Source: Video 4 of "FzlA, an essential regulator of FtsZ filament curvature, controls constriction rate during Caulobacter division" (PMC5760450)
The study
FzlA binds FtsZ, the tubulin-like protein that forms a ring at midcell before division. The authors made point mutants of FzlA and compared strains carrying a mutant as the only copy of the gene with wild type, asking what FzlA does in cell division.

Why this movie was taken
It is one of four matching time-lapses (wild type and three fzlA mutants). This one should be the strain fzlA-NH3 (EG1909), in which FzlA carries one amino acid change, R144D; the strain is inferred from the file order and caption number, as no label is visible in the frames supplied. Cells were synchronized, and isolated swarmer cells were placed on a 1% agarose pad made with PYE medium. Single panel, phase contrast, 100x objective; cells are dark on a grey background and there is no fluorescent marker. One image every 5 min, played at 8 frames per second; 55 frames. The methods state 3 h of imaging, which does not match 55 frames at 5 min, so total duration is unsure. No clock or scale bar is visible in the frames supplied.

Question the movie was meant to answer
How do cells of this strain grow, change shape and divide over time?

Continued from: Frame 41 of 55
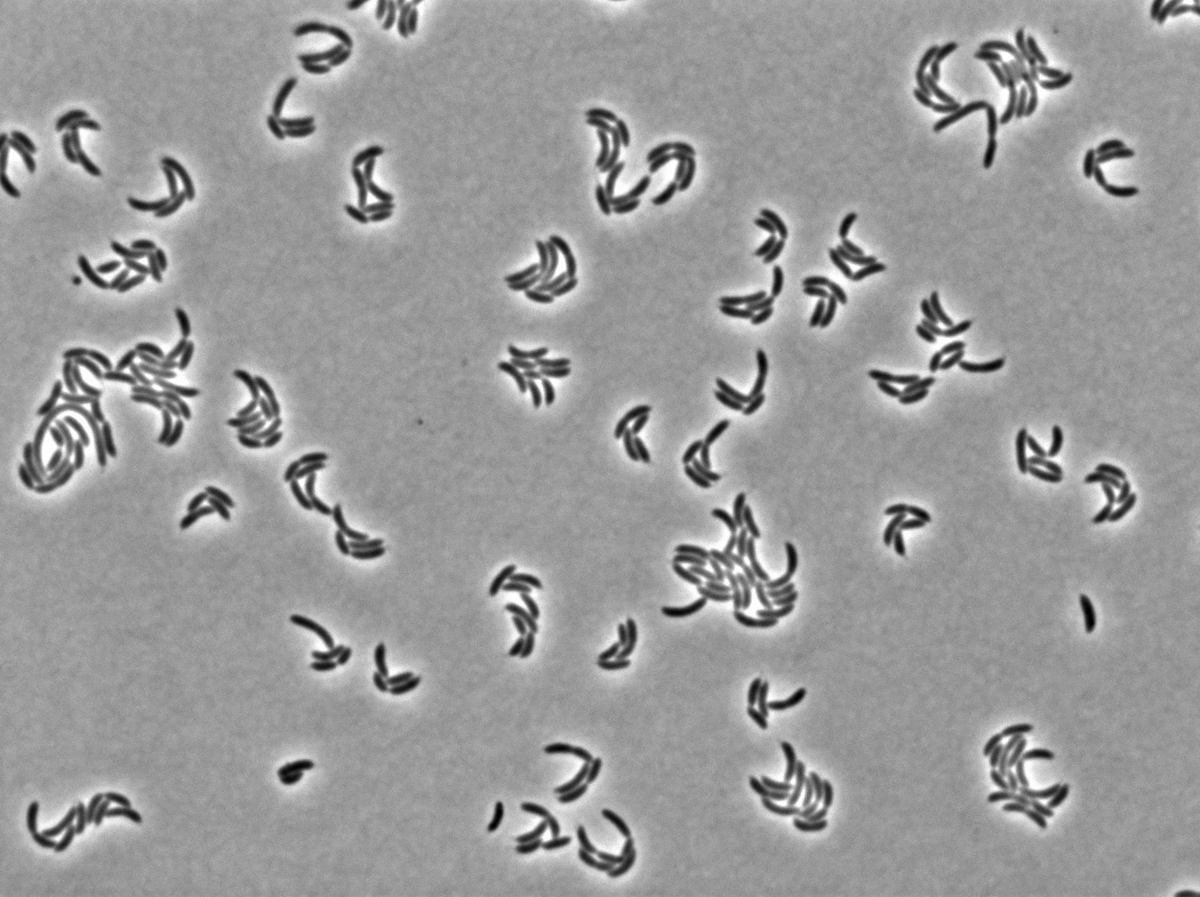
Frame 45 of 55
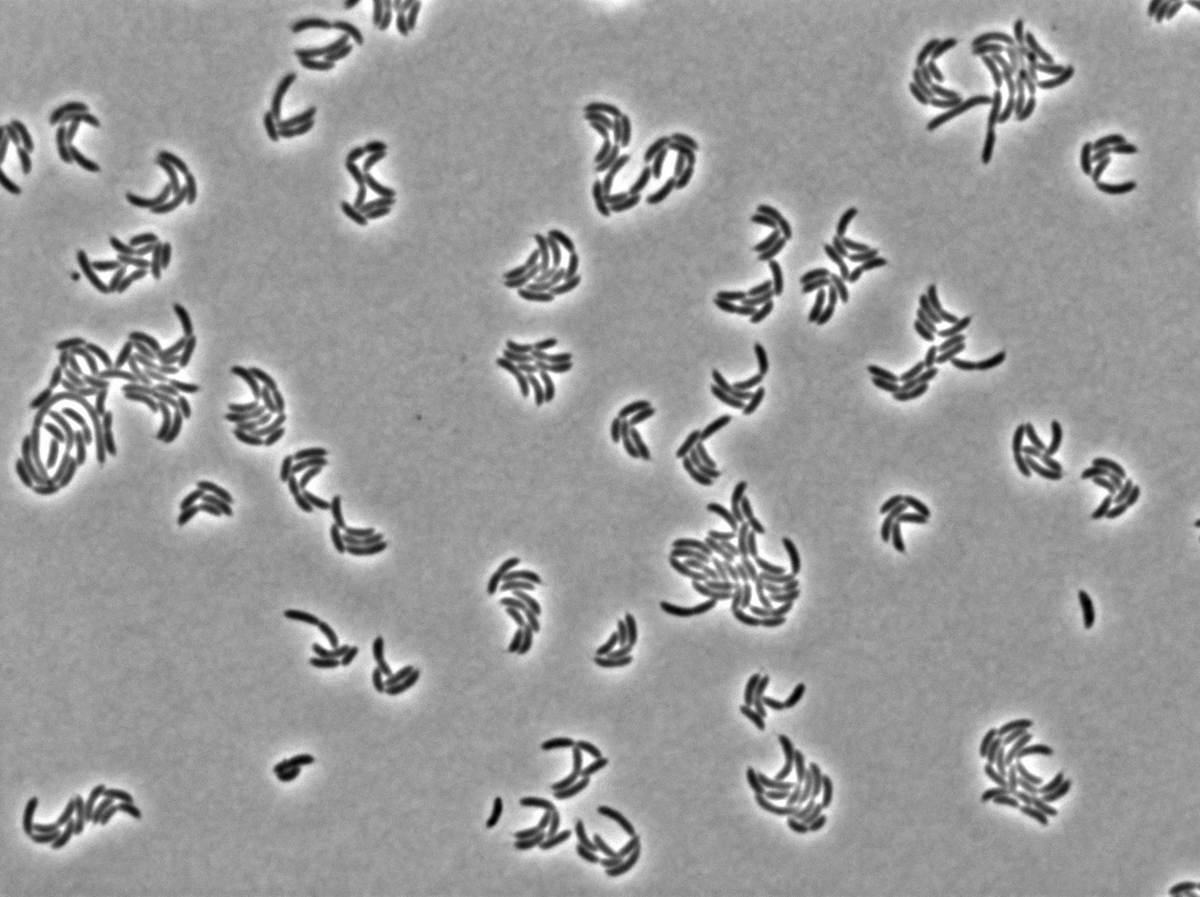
The third round is spreading through the outer, probably stalked, cells, while most other cells are elongating again between divisions. In the loop-shaped family at the upper edge, the smooth outer arc now reads as two rods meeting at an angle. In a hook-shaped family, a short rod appears inside the curve between one frame and the next, a final separation within about 5 min. Other outer arcs are only now narrowing or kinking, so FtsZ rings are probably at different stages across the field.

One compact family of about five gains another rod and now touches its neighbour. More than four cells from one founder means at least one line has divided three times. Such repeated division, with no general filamentation, shows that the variant FzlA, if this is R144D, sustains constriction over several cycles.

The long cell has probably completed a division at its corner: the end of one arm now projects past the bend, and the two arms meet as separate rods. Its other neck, nearer the free end, is still joined. The delay in this cell therefore ended in division. The small late divider begins to narrow in its longer lobe, while the two isolated short cells still barely grow.

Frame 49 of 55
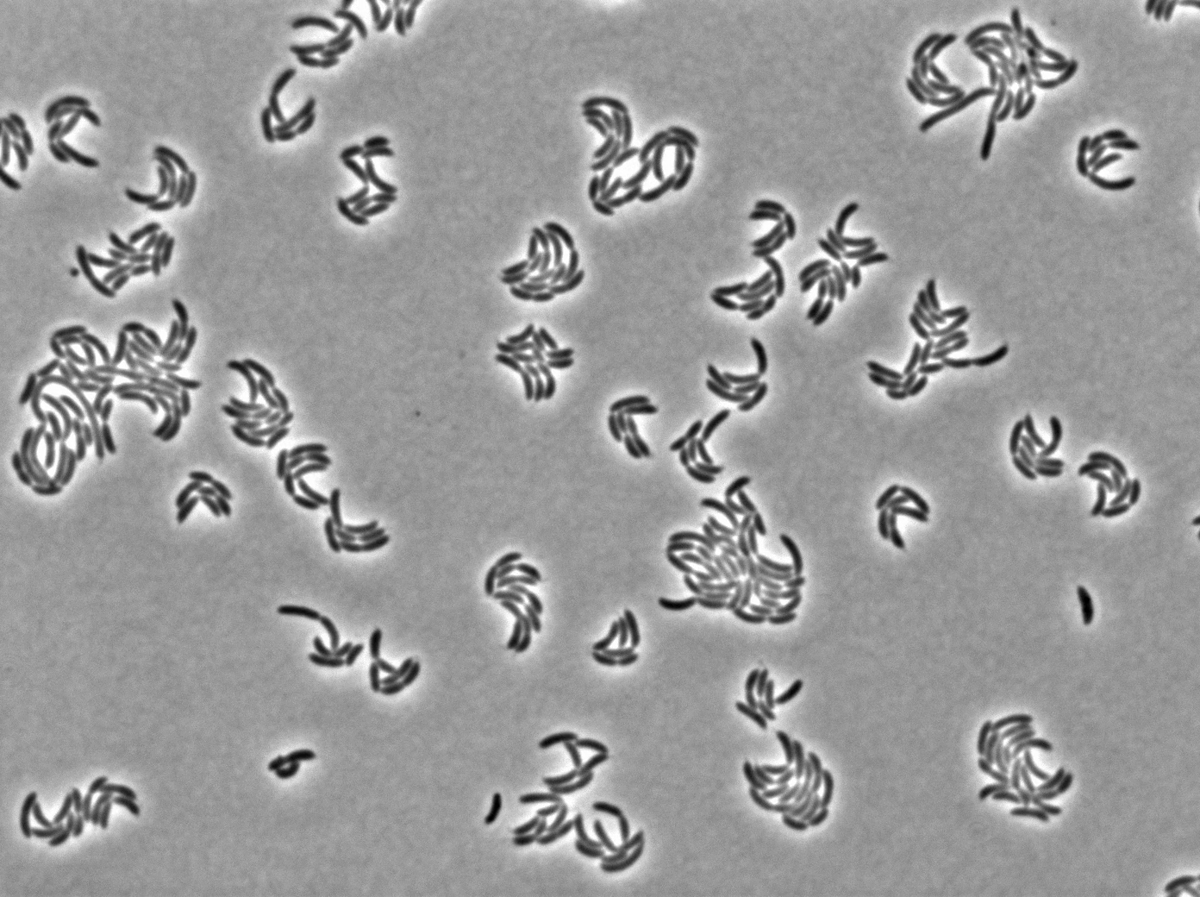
The cells are keeping elongation and division in balance, with third-round separations scattered across families rather than synchronized. Below the largest central colony, the long curved cell leaves only a short rod projecting within about two frames, so its inner half has probably separated and tucked against its relatives. In the small family below that colony, the J-shaped outer cell kinks, then frees its outer half as a straight rod; it is the far half of the daughter that divided first. In the large colony near the left edge, a short rod comes to lie beside the hooked cell at its top.

Elsewhere, growing sisters slowly turn side by side, probably because they adhere while their lengthening pushes on one another. In crowded colonies lineage is obscured, but in isolated families most outer cells have now divided a third time. FtsZ rings presumably keep reforming and recruiting FtsW/FtsI.

The two arms of the long cornered cell now grow as separate rods, the outer one still unusually long, while the neck nearer the other free end shows no clear completion. It remains an outlier rather than evidence of general filamentation. The two isolated short cells barely change, whereas the compact late divider has split its longer lobe, so three cells now enclose a small gap: slow growth has not stopped it dividing again.

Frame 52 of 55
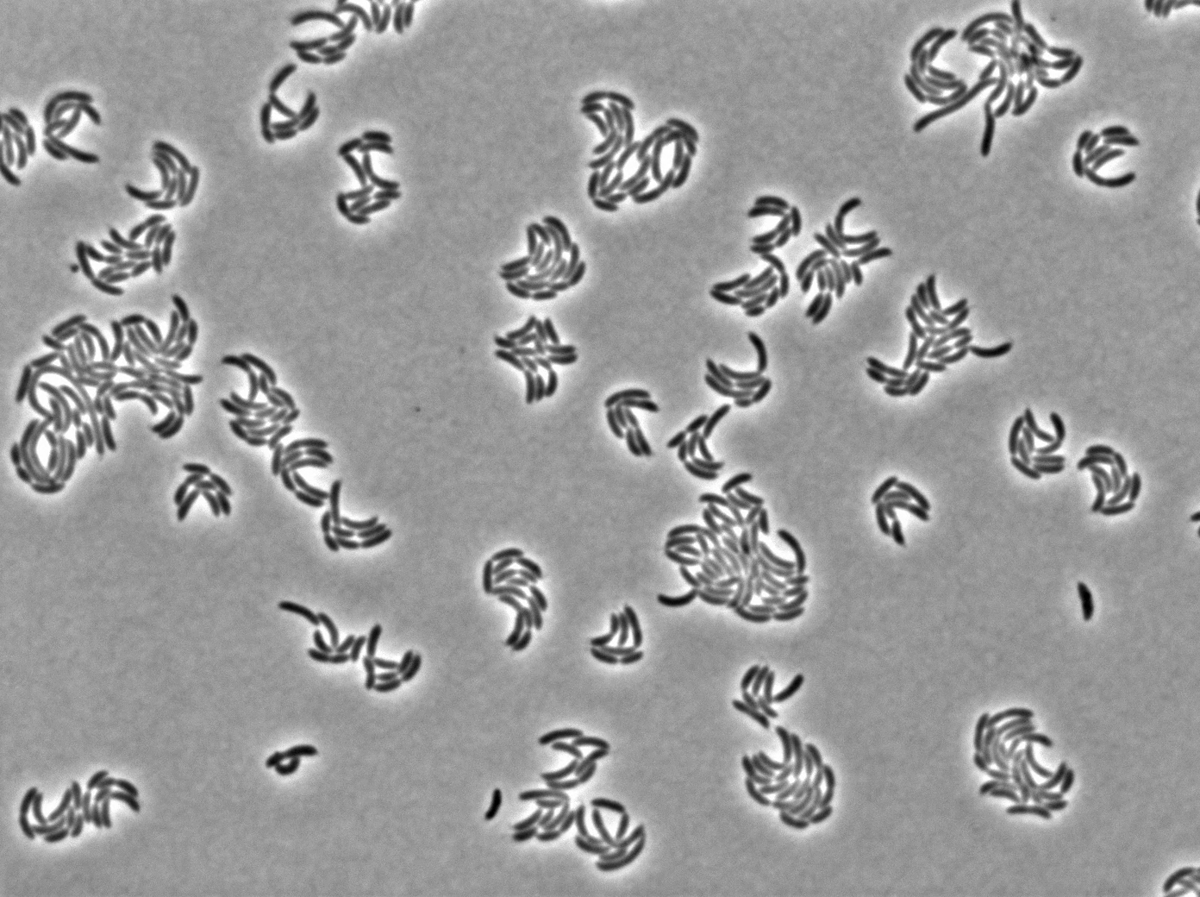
Growth and scattered divisions continue over these 15 min. At the top of the largest central colony, the sharply bent cell holds its angle for one more frame, then its outer half swings nearly flat within about 5 min. The final envelope links there have probably failed, following the same slow constriction and quick release as before. In the family with the long free arm toward the lower left, the arc now reads as a straight outer rod and a shorter inner one with a gap between them, another outer cell completing its third division.

The long upper-right outlier is probably finishing its second site: the rod projecting from that colony bends at the former neck near its inner end, as if two cells were pivoting there, although a kinked single cell is not excluded. Late constriction, and not a permanent block, best fits this cell, even though its other arm is still long.

Elsewhere, lengthening sisters press families closer: the two lower-left families now meet, and the looped colony packs in tighter. The two isolated cells still barely change. In most cells, FtsZ rings are presumably still assembling or only beginning to constrict.

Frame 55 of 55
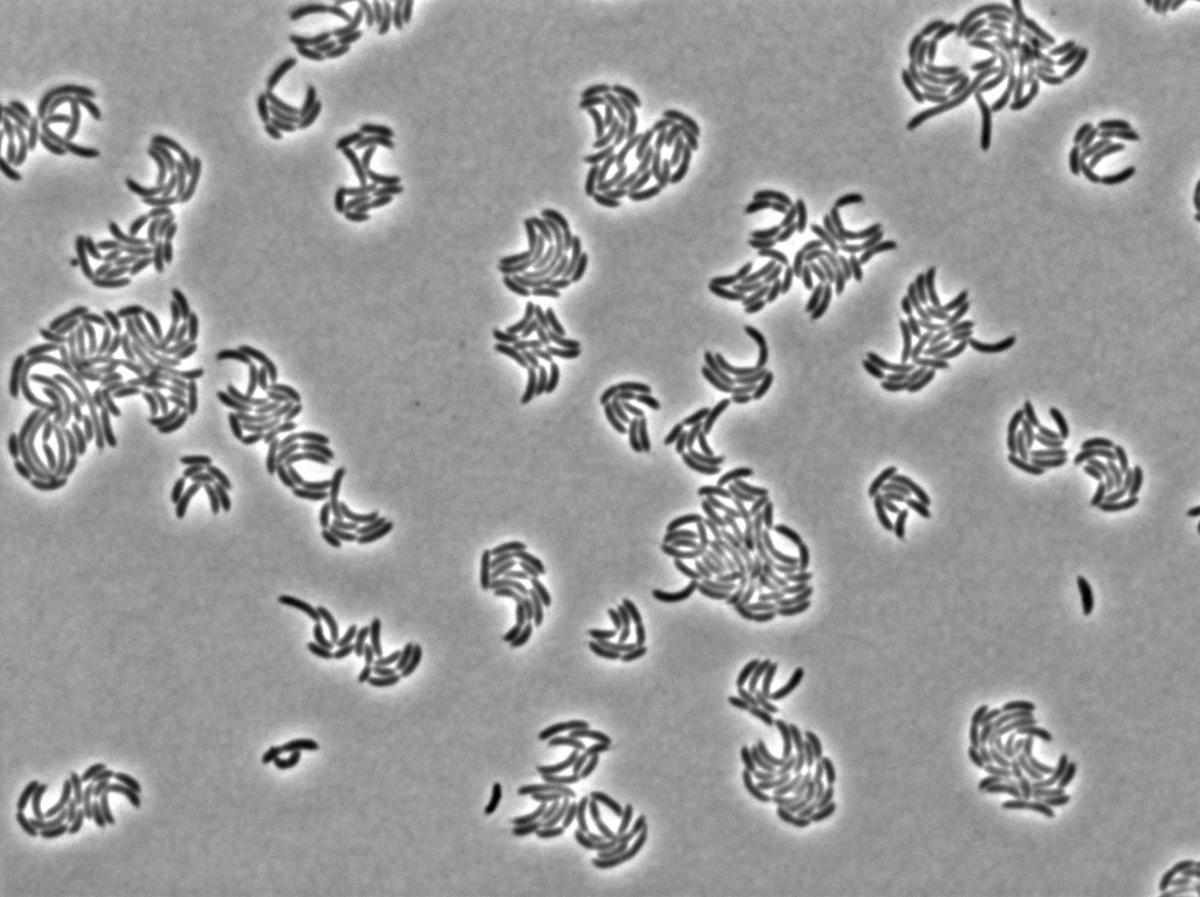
The cells end the movie still growing and dividing, with a few late separations against steady elongation. In the U-shaped part of the family beside the right-hand edge pair, the J-shaped cell straightens into a short outer rod set apart from its base, probably another completed division and the fourth along that outer line. Near the upper edge, a cell lying across its relatives holds its angle, then swings alongside them within about 5 min, either its last envelope links failing or adhesion taking hold. Lengthening rods bring two upper central families into contact and tighten other colonies.

FtsZ rings presumably keep reassembling and activating FtsW/FtsI. If this is R144D, FzlA with that change supports at least three rounds of division without general filamentation, keeping cells mostly short and curved. A modest slowing of constriction remains possible: only wild type, measured alongside, would show it. The two isolated short cells never resumed clear growth, so they say little about division.

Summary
Caulobacter* cells grow along their length, then use an FtsZ ring to direct wall synthesis inward; FzlA binds FtsZ and helps activate that constriction. Here the short, curved swarmers lengthened by about 20% without clear waists for about 35 min. Waists appeared mostly at 50–65 min, and by 105 min (frame 22) most founders had become two lobes or separate daughters, many of unequal length. The longer daughter then divided first, mostly at about 115–165 min, and its short inner half often folded against its sister; the shorter daughter usually followed 10–25 min later. By 185 min (frame 38) most isolated families had four members. The curved cell standing out from many of them was the outer half of the longer daughter, and it divided again at about 195–240 min (frames 40–49), a third round, often swinging free within one 5-min interval. One founder stayed joined until about 210 min, and two cells barely grew. The supplement's playback speed (2400x at 8 frames per second) supports 5-min intervals, so the movie spans 270 min despite the 3 h in the methods.

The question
Largely answered for this strain, listed in the supplement as video 4, fzlA-NH3 (R144D). Its cells elongate while keeping their curve and much the same width, then constrict, often off centre, and separate. Frames 1–22 show the first round, frames 22–38 most of the second, and frames 39–55 the third, with no general filamentation. The variant therefore supports repeated division as the only FzlA. In the matching wild-type movie, going from a first visible neck to a deep one took about as long (mean 19 min against 21 min here), whereas the NH2 movie took about 30 min, so a large slowing is excluded but a small one is not at 5-min sampling. Cells here were about 10% longer than wild type when they first necked, but the founders began about 13% longer, so this may reflect their starting size. Ring assembly, FzlA binding and wall synthesis are not visible.

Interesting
First, in 24 isolated families followed frame by frame, the daughter that divided first was the larger one, though in about five the two were nearly equal. That fits the known pattern of a larger stalked daughter that replicates at once and a smaller swarmer held in G1 [PMC11474046], and the wild-type families I followed usually looked similar. I am confident of the order; stalk identity is inferred, and a stalked-pole marker would test it.

Second, one ordinary-looking founder at the upper right stayed joined far longer. It necked near one end at about 150 min, formed a sharp corner by 185 min, parted at the corner by about 210 min, and probably at the first neck near 250 min; one arm was still long at the end. An already very long founder at the left divided near one end and kept a long arc. Extra length may allow more than one ring. The delay is clear, the cause a guess; FtsZ and DNA-damage reporters would separate ring failure from checkpoint arrest.

Third, the two barely growing cells gained only about 30% and 12% in length over 270 min and became more phase-dark. They may be dense and dormant, but halos also alter contrast. A non-growing cell appears in the wild-type movie too, so this need not come from the mutation; quantitative phase imaging and a viability dye would help.

